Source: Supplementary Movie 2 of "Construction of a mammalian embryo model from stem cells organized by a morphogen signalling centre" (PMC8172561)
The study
The authors build embryo-like structures ("embryoids") from mouse embryonic stem cells. At day 3 a small aggregate (50 cells at the start), treated for about 8 h with BMP4 protein so that it acts as a local source of signals, is merged with a larger untreated aggregate (100 cells at the start). The merged structure is grown in a minimal serum-free medium (N2B27), and the authors test which tissues form and where.

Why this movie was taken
It is part of the description of the tissues in late embryoids. It shows one live day 8 embryoid in lateral view, in a single panel of what appears to be plain transmitted light, with no fluorescent marker visible; darker areas simply pass less light. The stem cell line and which end is anterior are not given for this movie. A 10X/0.30 dry objective was used, with one image every 0.046 s for 12 s as stated; the file's frame count does not match this exactly. No scale bar or clock is visible in the frames seen.

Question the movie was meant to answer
Over a few seconds, does any part of the embryoid move or change shape, and if so where and with what timing?

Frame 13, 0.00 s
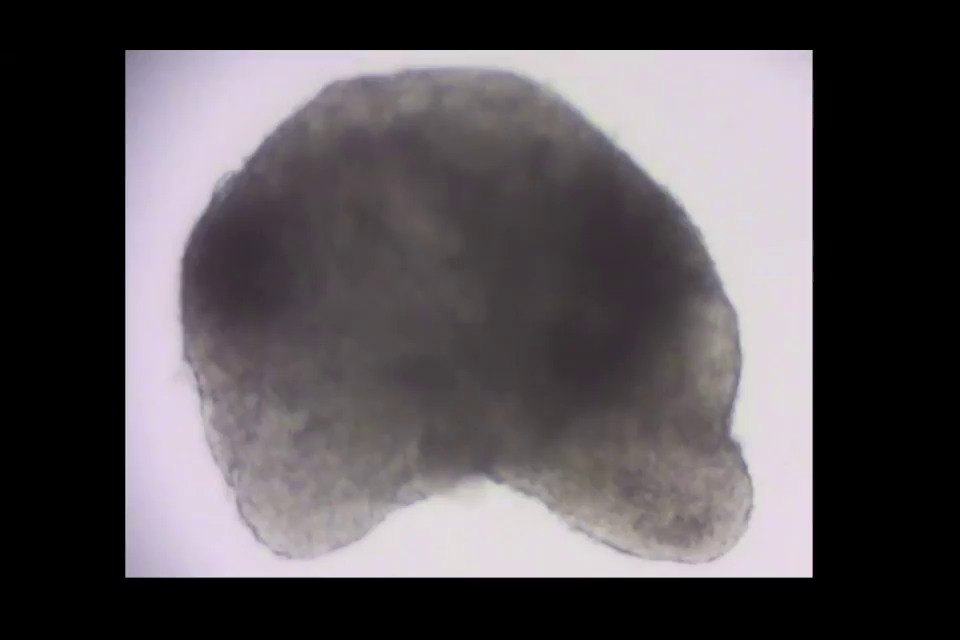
This day 8 embryoid is a living, multi-tissue structure grown from mouse embryonic stem cells, in which the small BMP4-treated aggregate was meant to act as an organizer for its larger untreated partner. In the mouse embryo, BMP4 induces Wnt and Nodal signalling in neighbouring cells. Together these drive gastrulation, producing mesoderm and endoderm while cells farther from the signals can become neural.

By now the embryoid has lost the form of two joined spheres. It is a single arched body with a continuous, mostly smooth edge, and two blunt lobes flank a notch on its concave side. The lobes pass more light, so they are probably thinner or less densely packed, whereas the thick body is darkest in two regions near its opposite flanks. Density alone cannot identify these tissues, or say which end is anterior.

The movie probes movement over seconds, too fast for growth or most cell rearrangement. If cardiac mesoderm has matured, its cardiomyocytes should contract together with each calcium rise, then relax, tugging repeatedly on one patch of tissue. Drift would instead shift the whole embryoid. This single frame gives the resting reference shape at best, because the phase of any contraction is unknown.

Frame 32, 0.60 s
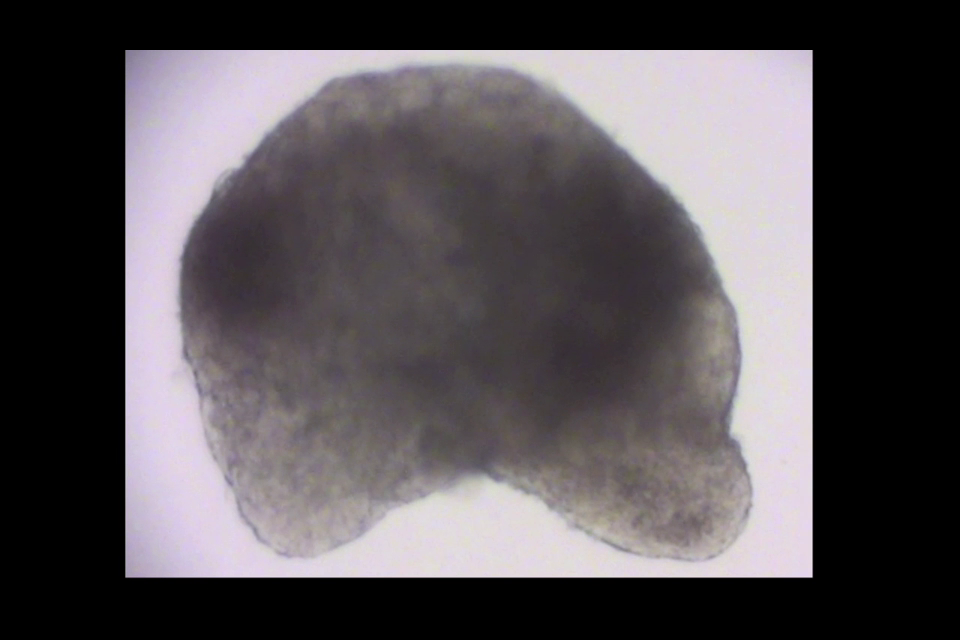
The embryoid rests for about the first half second, and then part of it starts to contract. By 0.60 s the mottled tissue at the base of the larger lobe has begun to pull inward, toward the thick body, while the lobe's outer wall, below the flank with the loose surface, starts to slide the other way, toward the lobe tip. Neighbouring tissues moving in opposite directions cannot be drift. Shortening cells between or beneath them are the likely cause. The pull is perhaps a third of its full size when the interval ends, so the lobe's outline still looks almost unchanged.

So fast a start fits cardiomyocytes, in which an action potential lets calcium in and sarcomeres shorten within a tenth or two of a second. No marker shows the cell type here, and one onset cannot yet show a rhythm.

The whole body also creeps slightly toward its convex side. Both lobes, the notch and the flanks share this shift, so it is probably passive drift, separate from the contraction.

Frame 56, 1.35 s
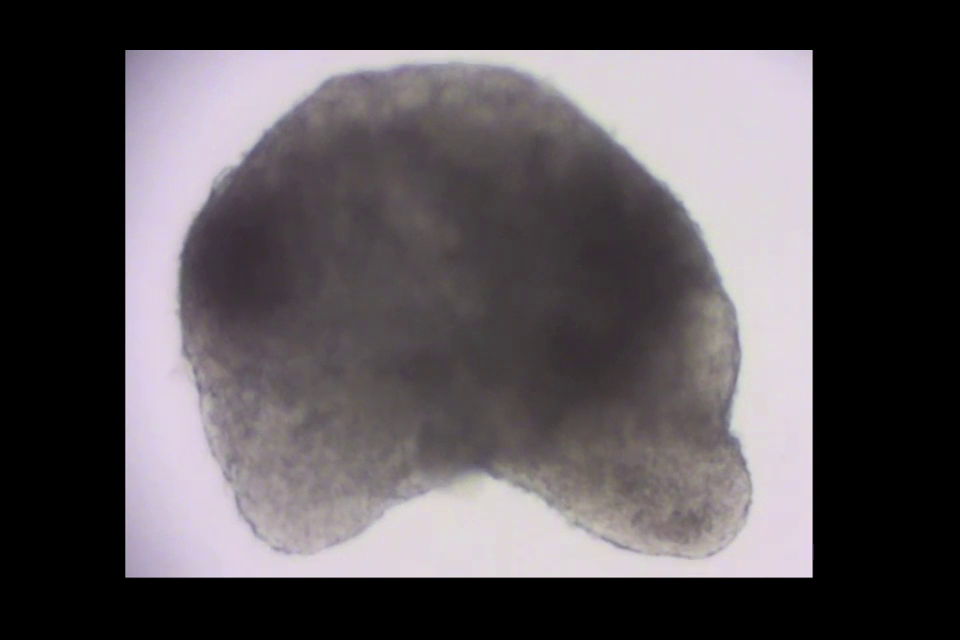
The embryoid completes its first visible beat. Tissue at the base of the larger lobe pulls inward, toward the thick body, and the lobe's outer wall slides toward the tip. Both are farthest from rest at about 0.75 s and have mostly returned by about 1.0 s. The pull is small, about 1% of the body's length, which is why the outline barely changes, but it is quick and it recoils.

A fast shortening followed by relaxation is what coupled cardiomyocytes produce when calcium enters and is then pumped out again. The smaller lobe and both flanks only follow the body, so the contractile tissue is probably confined to the larger lobe and the adjoining body. Because the wall and the core move in opposite directions, the source probably lies inside, with the wall as passive cover.

The rest of the interval is quiet except for a slow, shared creep toward the convex side, which still fits passive drift. One beat does not establish a rhythm, but it shows that part of this embryoid generates force.

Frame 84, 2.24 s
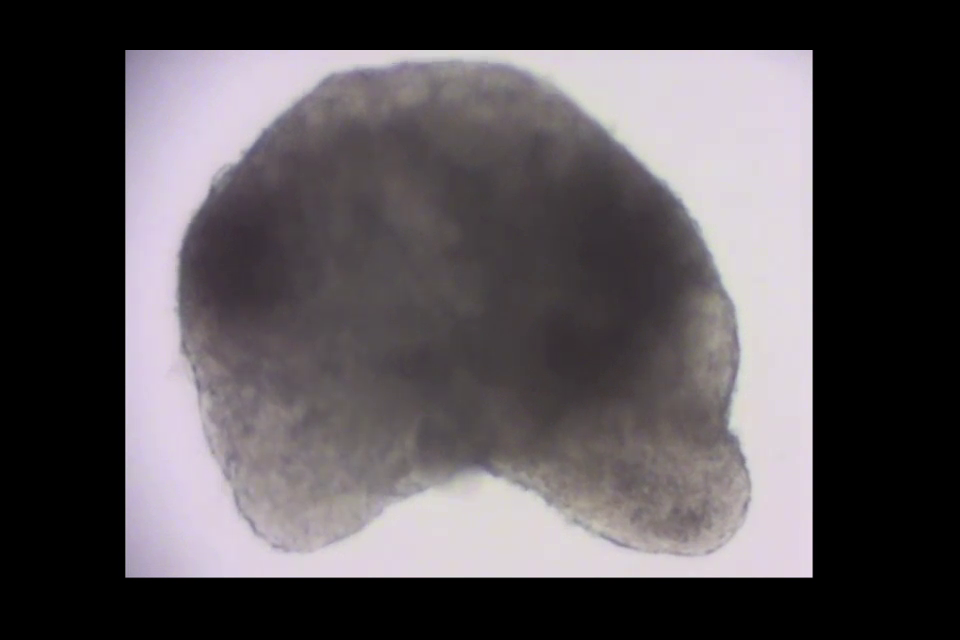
The embryoid beats a second time, about 1 s after the first. From about 1.6 s the core of the larger lobe is drawn toward the body while the outer wall slides tipward. Both peak near 1.73 s and are largely relaxed by about 2.0 s. The same tissue moves along the same paths as before, so this is a repeated contraction of one structure rather than a chance jolt.

An interval of about 1 s suggests that some cells are acting as a pacemaker, depolarizing spontaneously and triggering their neighbours through gap junctions. In mouse embryos the first cardiac contractions run at about 30 per minute and reach about 60 within roughly five hours (PMC5059139), so an early cardiac tissue could keep this pace. Two beats are still too few to judge regularity.

The whole body goes on creeping toward its convex side, with a smaller shift toward the loose-surface flank. The dense flank keeps its rounded edge and shows no pull of its own.

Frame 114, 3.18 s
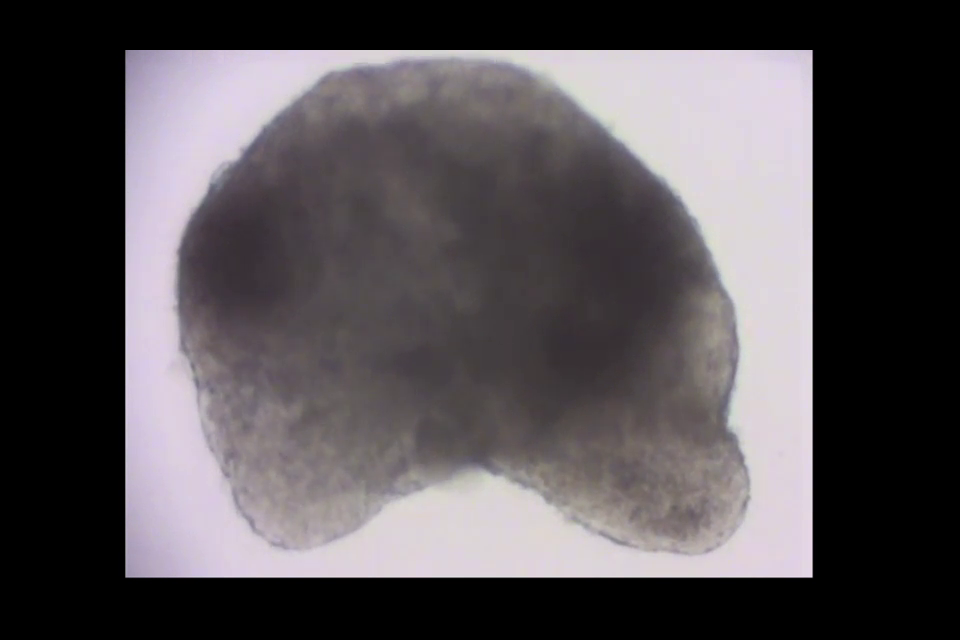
The embryoid's third beat arrives on time, at about 2.71 s, again about 1 s after the one before. The steady interval supports a single pacing source with well-coupled followers, because poorly coupled cells would give patchy or variable twitches.

The larger lobe carries the most obvious motion, its core drawn into the body and its outer wall slid toward the tip. The motion reaches further, though. Deep tissue in a band running from the lobe's base toward the middle of the thick body also jerks toward the convex side, and the convex edge is nudged outward with it. The contractile tissue, or the tissue it drags, therefore probably extends from the lobe into the body. The dense flank with the loose surface stays rounded and only rides along, so high density there does not mark the contracting cells.

Between beats all these parts come back to their resting arrangement. A separate slow creep carries the whole body further toward its convex side, which fits passive drift.

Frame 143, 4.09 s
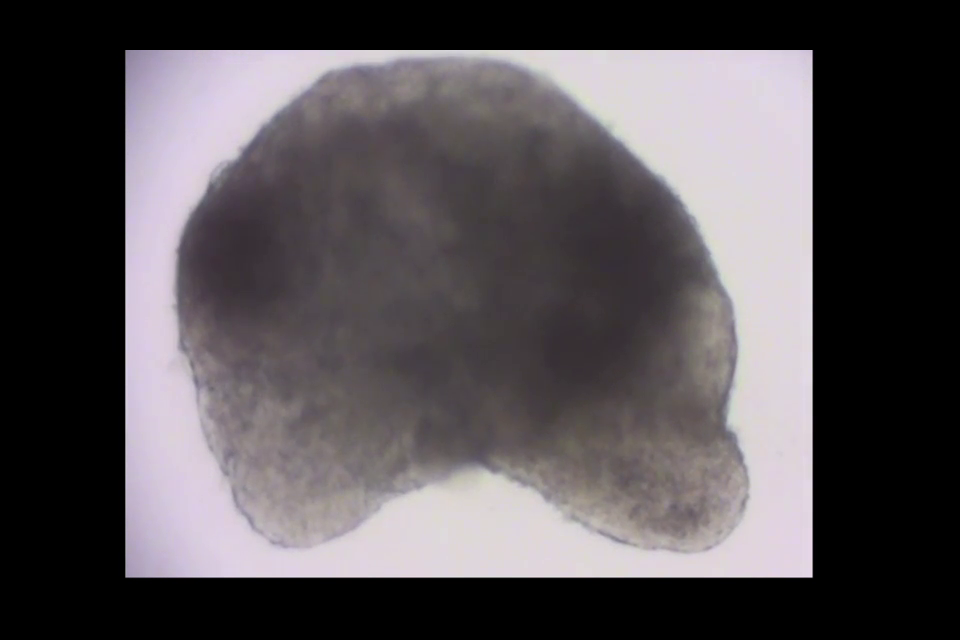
The embryoid beats a fourth time, with shortening greatest at about 3.72 s. The core of the larger lobe moves into the body as its outer wall slides tipward, and the notch-side wall of the same lobe also shifts toward the concave side. The two walls thus move one way while the core goes the other. A contractile strand or sac inside the lobe, pulling on its base, would do this. A sheet contracting in the wall itself would more probably pucker the surface, which does not happen.

The contraction lasts about a quarter of a second at half its height, and the tissue then rests for about half a second before the next. That pause lets cells clear calcium and regain excitability, so each beat starts from the same length.

The shoulder beside the loose surface makes no movement of its own. The slow creep toward the convex side, and slightly toward the loose-surface flank, carries all edges together and remains best explained as drift.

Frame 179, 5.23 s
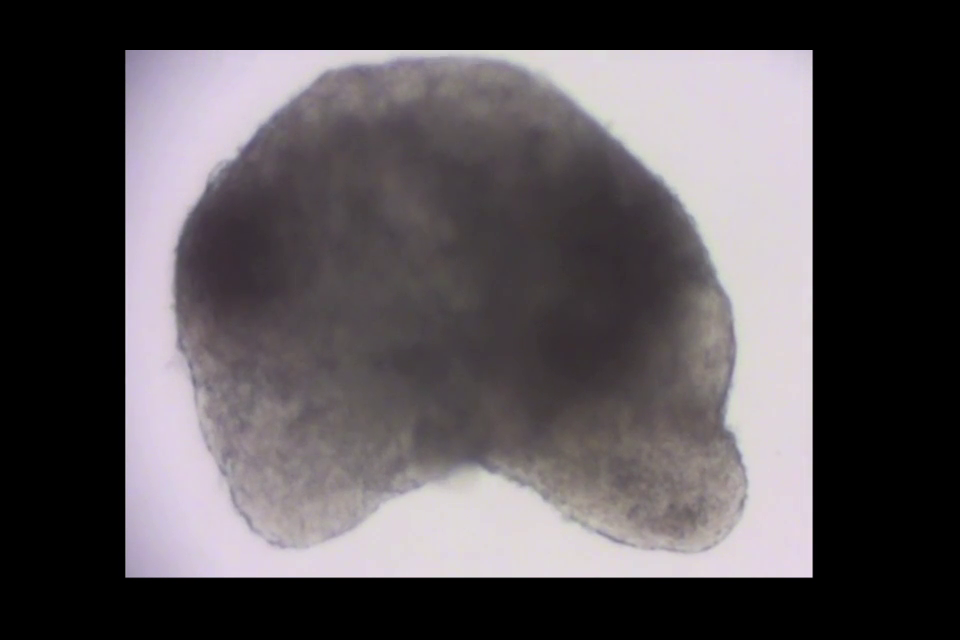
The embryoid beats a fifth time, at about 4.76 s, by the same inward pull of the larger lobe's core and tipward slide of its outer wall. Five beats with nearly equal size and spacing mean that the pacing cells fire reliably and the tissue they drive responds each time without failing.

The dense flank with the loose surface is not the source. Its edge moves by only a small fraction of what the lobe's core does, and the shoulder neither dents nor recoils. That flank is either non-contractile or too stiff and thick to be deformed by the neighbouring contraction.

The body's slow creep changes direction. Movement toward the convex side stops, and the whole embryoid, including the opposite flank and smaller lobe, now eases toward the loose-surface flank. This shift is gradual and spans rest as well as contraction, so it is probably the embryoid rocking or drifting in its medium, although repeated beating could contribute small nudges.

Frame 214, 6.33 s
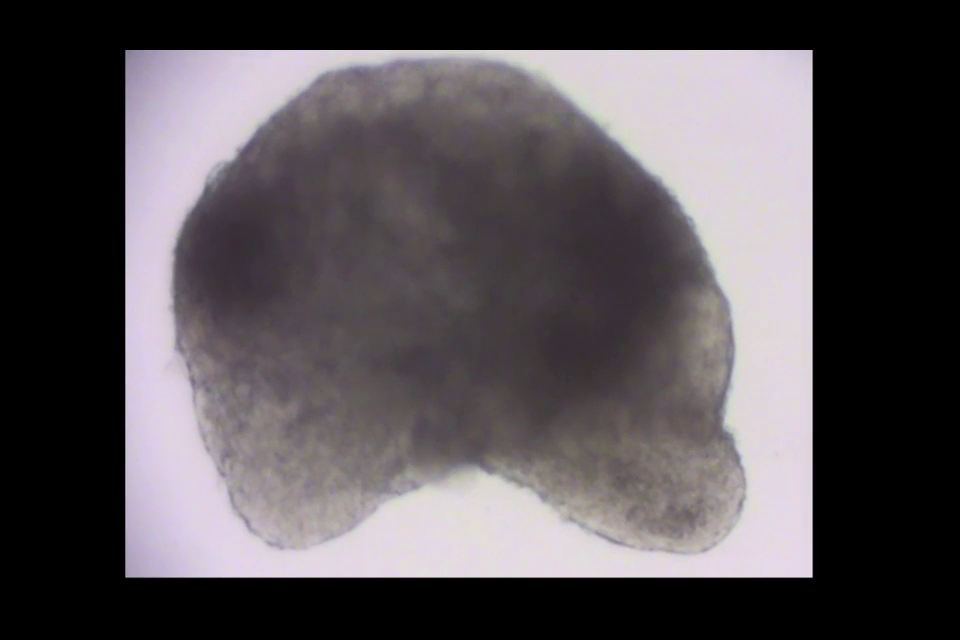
The embryoid beats a sixth time. The larger lobe is relaxed until about 5.6 s, shortens to a peak at about 5.76 s and is back near rest by about 6.05 s, so this interval holds one whole cycle between two quiet periods. The mottled tissue at the lobe's base is pulled in and then settles back into the same arrangement, which shows elastic recoil rather than a lasting rearrangement of cells.

The dense flank opposite the loose surface does not take part. Its edge, and the pale patch of wall beside it, are neither squeezed nor stretched, and shading changes there are flicker. The contraction is therefore local, and the beating tissue is only one of several in this embryoid. This fits the idea that cardiac mesoderm arises in one region, but no marker confirms the cell type or says which end is anterior.

The slow sideways creep toward the loose-surface flank continues, and movement toward the convex side has begun to reverse slightly.

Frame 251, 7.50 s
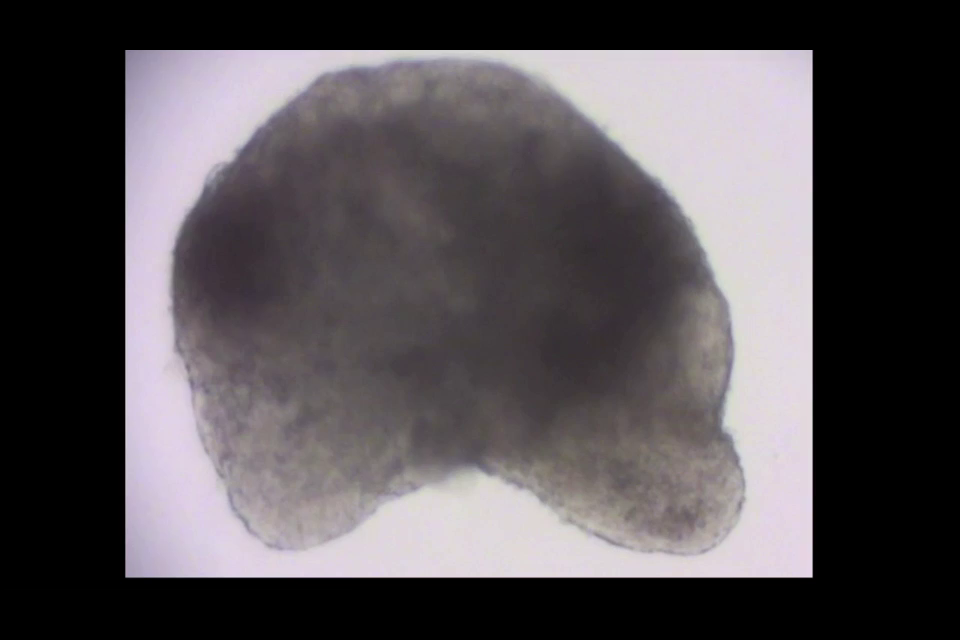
The embryoid beats a seventh time, and the larger lobe is where it shows best. From about 6.6 s the mottled tissue at its base is drawn toward the thick body while the scalloped outer wall slides toward the tip. The pull is greatest at about 6.77 s and nearly gone by about 7.1 s. The changing sharpness of the mottling is thus partly real tissue movement. Once drift is allowed for, the pattern is displaced at the beat and comes back afterwards.

The deep tissue of the body and the convex edge start to move slightly before the lobe, by several hundredths of a second. Excitation probably reaches the body end of the contractile tissue first and spreads cell to cell toward the lobe, but a purely mechanical delay through soft tissue could look the same.

The lobe is at rest when the interval ends. The body as a whole continues toward the loose-surface flank and now also eases toward the concave side, a shared rocking with no change of shape.

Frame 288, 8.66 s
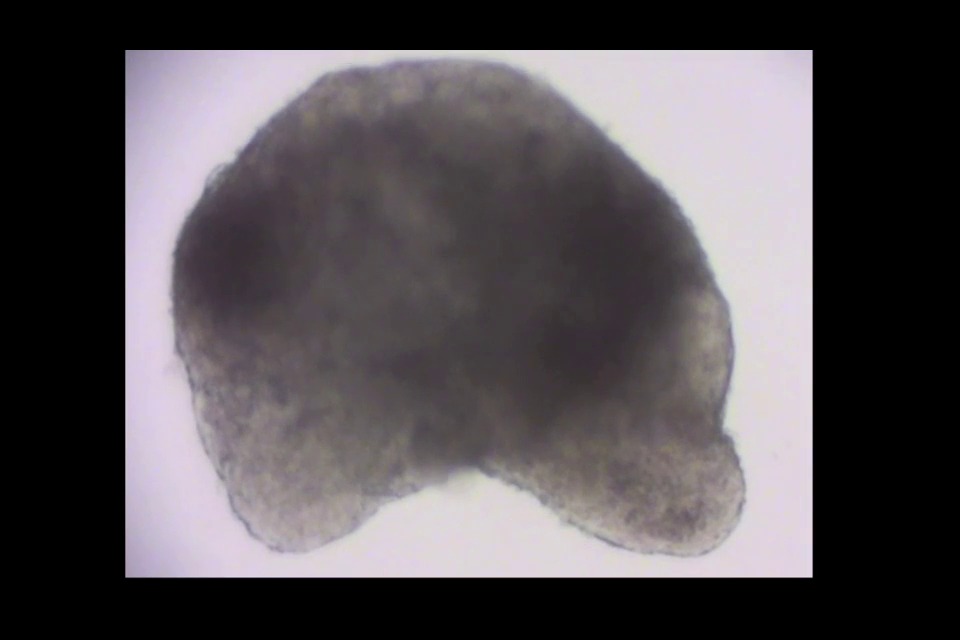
The embryoid beats an eighth time, at about 7.75 s, and the next contraction is just starting as the interval closes at 8.66 s. Between them the larger lobe rests for about half a second with its mottled tissue still. The spacing remains about 1 s, so the pacemaking cells are neither speeding up nor tiring over the period seen so far.

The small lengthening between the convex edge and the lobe tips at the end has a likely active part. Each beat begins by nudging deep body tissue and the convex edge outward before the lobe's core is pulled in, and 8.66 s catches about that moment. The change is close to the limit of measurement in one frame, but it fits the repeated sequence.

The slower easing of the lobes, the notch and the body toward the concave side is a different movement. It is gradual and shared by both lobes, while only the larger lobe beats, so passive rocking explains it better.

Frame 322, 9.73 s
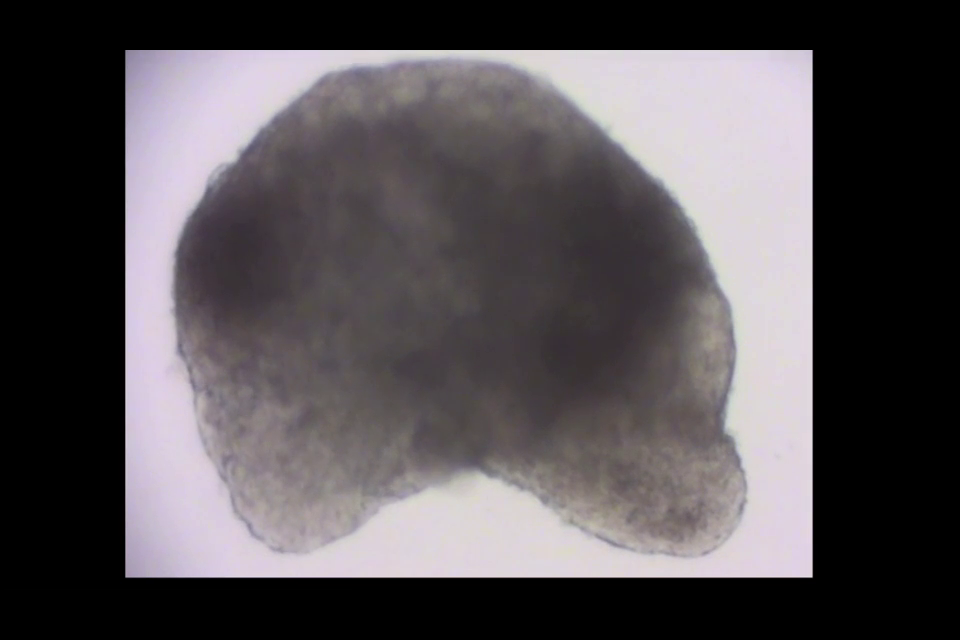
The embryoid beats a ninth time, with the larger lobe most contracted at about 8.82 s and relaxed by about 9.1 s. By 9.73 s the tenth beat is already about half developed, with the lobe's core partly drawn into the body and its wall partly slid toward the tip. So this interval begins and ends in contraction, with one pause between.

Such exact repetition argues for electrically coupled muscle. Irregular twitches of separate cells, or the slower squeezing of smooth muscle, would not normally give quarter-second pulses about 1 s apart in the same direction each time. Cardiac muscle is the best explanation. In other work, mouse embryo models that include extraembryonic cells also form a beating structure by day 8, and it expresses myosin heavy chain and GATA4 (PMC9534772). This movie reports no such marker.

The flanks keep their shapes and now shift together toward the smaller lobe, reversing the earlier sideways creep. Since opposite edges move alike, this is rocking of the whole body rather than narrowing.

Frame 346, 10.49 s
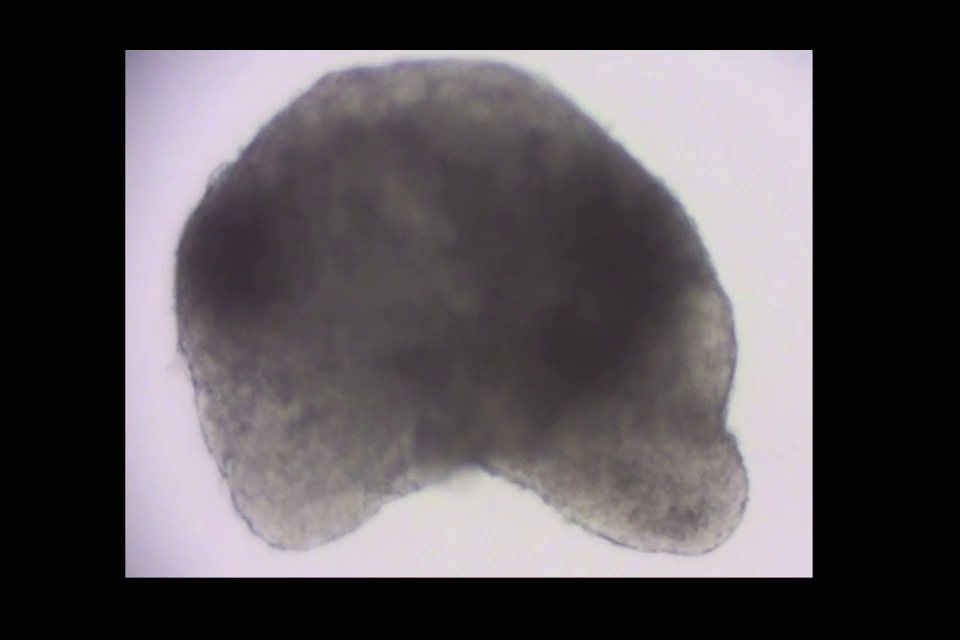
The embryoid finishes its tenth beat. The larger lobe is already shortening at the start, peaks at about 9.83 s and has recoiled by about 10.2 s, and then rests through 10.49 s. The core of the lobe returns outward and the outer wall slides back toward its base as calcium is presumably cleared and the cells lengthen.

This relaxation helps explain why the convex edge and the lobes seem to move unequally. At the start the convex edge was being pushed outward and the larger lobe's walls toward the concave side by the contraction. As the tissue relaxes, the convex edge recoils, and this offsets the slow creep of the whole body back toward the convex side. The lobes, where recoil and creep run the same way, therefore appear to move further.

The smaller lobe follows only the creep. Its mottled tissue, crease and neighbouring pale wall show no pulse of their own, so it is probably not made of coupled contractile tissue, or its muscle, if any, is silent.

